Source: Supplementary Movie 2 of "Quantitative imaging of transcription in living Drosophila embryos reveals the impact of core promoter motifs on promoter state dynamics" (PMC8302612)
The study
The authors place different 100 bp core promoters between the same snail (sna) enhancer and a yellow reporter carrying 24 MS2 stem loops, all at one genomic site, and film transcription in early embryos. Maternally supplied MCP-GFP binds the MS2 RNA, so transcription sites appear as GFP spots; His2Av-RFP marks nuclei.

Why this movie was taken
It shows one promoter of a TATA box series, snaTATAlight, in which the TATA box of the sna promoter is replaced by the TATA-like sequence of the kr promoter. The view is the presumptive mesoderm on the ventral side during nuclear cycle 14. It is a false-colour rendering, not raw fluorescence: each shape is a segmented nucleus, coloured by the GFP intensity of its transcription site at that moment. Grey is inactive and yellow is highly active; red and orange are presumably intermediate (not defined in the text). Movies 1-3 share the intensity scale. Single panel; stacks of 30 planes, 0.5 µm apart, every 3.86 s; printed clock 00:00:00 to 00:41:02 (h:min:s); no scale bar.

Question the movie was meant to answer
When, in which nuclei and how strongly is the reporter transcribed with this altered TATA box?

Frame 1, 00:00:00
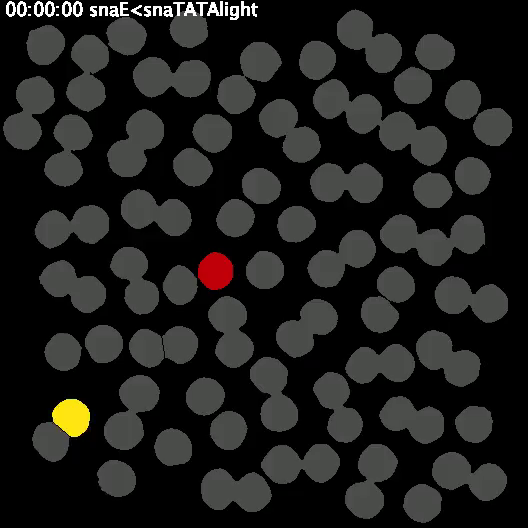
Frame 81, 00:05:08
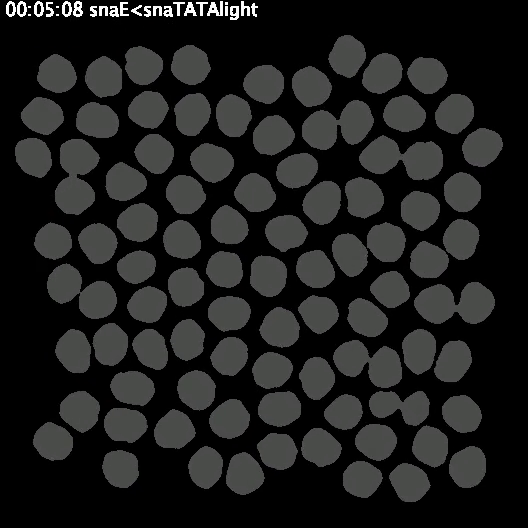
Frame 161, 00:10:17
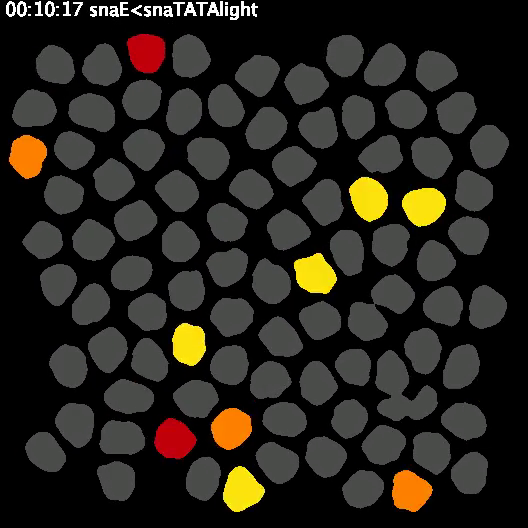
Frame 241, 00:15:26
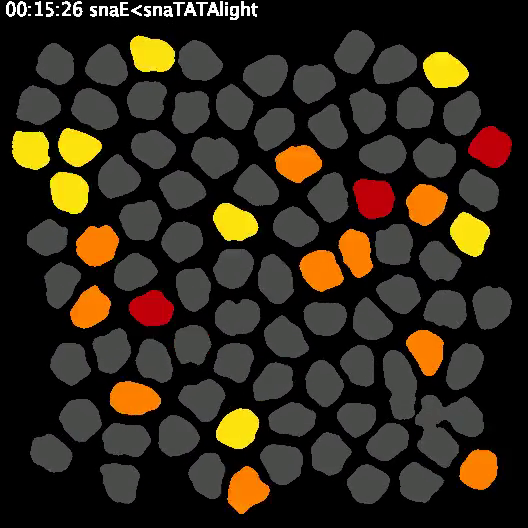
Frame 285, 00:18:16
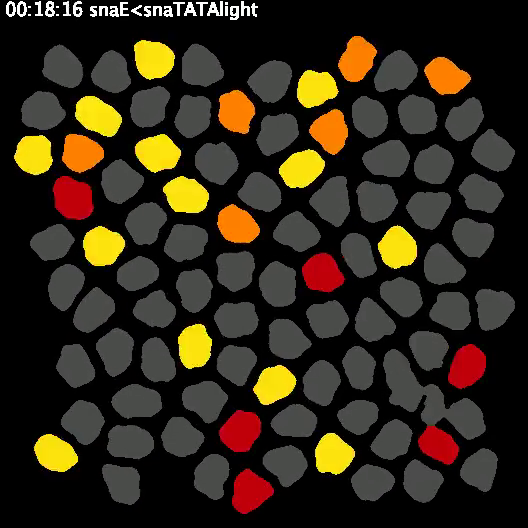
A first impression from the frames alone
A probable sister pair shrinks and vanishes, as if two nuclei fall out of the cortical layer. In the lower right, two nuclei look small and close together by about 4:37. They then fuse with neighbouring outlines, leave a tiny isolated body at 23:25, and have no clear counterpart after 23:55. A rough count of that corner gives about two or three fewer outlines at 27:39 than at 4:37. A touching pair at 0:00 in the same place is a plausible origin. Known biology: syncytial nuclei with DNA damage or faulty mitosis drop inward, often as sister pairs, through a Chk2-dependent response. Inference: the merged patch may be nuclear fallout after mitosis 13 rather than only bad segmentation. It would also confound the patch's apparent transcriptional lag, because neighbours became separable and detectably active only after the bodies disappeared.

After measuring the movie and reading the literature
Two probable sister nuclei leave embryo surface
In one early fly embryo, 2 of 93 nuclei, apparently a newborn sister pair, shrink together and vanish from the imaged surface layer, which fits a known way for embryos to lose nuclei after a faulty division.

What cannot be tested comes first: the movie shows outlines from flattened stacks and starts after the division, so neither descent into the embryo nor a faulty mitosis can be seen, and no DNA-damage test is possible.

What is seen is clear. After the last shared division, 2 of 93 nuclei in the lower right shrink in step from about two minutes. At 4:37 they measure 680 and 766 px against a median of 1159 and a minimum of 966 for the other 91. They stay small for a quarter of an hour, touching neighbours so that outlines merge, then vanish one after the other, the first at about 19:35 and the second between 23:25 and 23:55. The count is then 91, and the surviving outlines in that corner are of normal size, which argues against fusion or merging. The count alone would not carry this: it climbs back to 93-95 late on as lobed outlines split. The individual tracks carry it.

They are probably sisters: joined at frame 1 and each other's nearest neighbour. Movie 1, with the normal promoter, has one similar pair, 2 of 95, shrinking early and gone just after frame 261. Movie 3 keeps all 82. That is 4 of 270 nuclei, in 2 of 3 false-colour embryos, and not confined to the altered TATA box. Three raw movies showed no interior case, though they were tracked only from frame 81 or 151.

Loss from the surface layer, nuclear fallout, fits best. A faulty division as cause is plausible from published work but untested here. Raw Movie 4 shows one late chromatin bridge followed by one undersized nucleus, but it leaves the field. The reader's Chk2 link is also untested, and PMC13197460 favours passive expulsion. The idea that neighbours light up only after clearance is not a rule: 2 of 5 were active earlier, 3 of 5 were not, and only 1 started at clearance.

I found no mention in the parts of the source paper I checked: text by keyword, Figs 1 and 3, supplementary text and peer review. Fig. 4 was not viewed. The biology is in print: PMC13197460 traced all paired losses to sisters, mostly in interphase 14. A remaining hint is that the doomed pairs rarely show the reporter, but about a fifth of ordinary nuclei are silent in the same windows, so two pairs cannot establish it. For the paper's numbers the effect is at most about two nuclei in 93.

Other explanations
1. Fragments or merging of normal masks, 0.07. For: outlines merge and hard split lines appear; count drifts back late. Against: two separate small objects at frame 73 before merging; normal-sized neighbours afterwards.
2. Nuclei that stay in the layer but fall below the Otsu threshold, 0.07. For: only masks are available. Against: neither mask comes back in the tracks; focus drift or bleaching should affect other nuclei too. Not directly testable.
3. Fusion, 0.01. Against: no enlarged nucleus.
4. Real loss through crowding or poor anchorage, not a faulty mitosis, 0.25, or of two unrelated nuclei, 0.1 (these overlap with the main explanation). For: PMC13197460 reports rare isolated losses. Against: the two shrink in step and are mutual nearest neighbours, in 2 of 2 lost pairs.

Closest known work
PMC13197460 (opened; Nat Commun 2026), nearest: live Histone-RFP embryos; paired losses from the cortex are always sisters, after segregation defects, most in interphase 14, low at 22-28 C and higher at 29 C. Same: paired loss in nc14. Differs: there the mitosis and depth are seen; no MS2 reporter in the passages read. Left as new here: only a hint that such pairs rarely show the reporter.
PMC5374399 (opened): elimination of surface nuclei in maternal-haploid mutants, density constant in a control; cites Philp 1993. Differs: mutant.
PMC3566930 (abstract opening only): reduced maternal MOF, spontaneous mitotic defects and bridges.
PMC6238532 (abstract opening only): DNA damage and Chk2 after loss of vasa.
Iampietro 2014, Chk2-dependent mRNA retention in damaged nuclei: title in a reference list only, not opened; it could bear on the reporter hint.

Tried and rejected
Fragmentation of neighbour masks (unlikely). Repeated frames (none). Neighbours silent until the bodies vanish (fails in 2 of 5, fits in timing in 1 of 5). Inward movement or interior loss in raw Movies 4, 5, 7: none found; dwindling tracks were at the field edge, apart from one late split or tracking loss in Movie 7. This search has no positive interior case to validate it. Movie 4: late chromatin bridge at frames 29-41; one nucleus of the pair then stays small and slides off the edge while the other looks normal, so it is not counted.

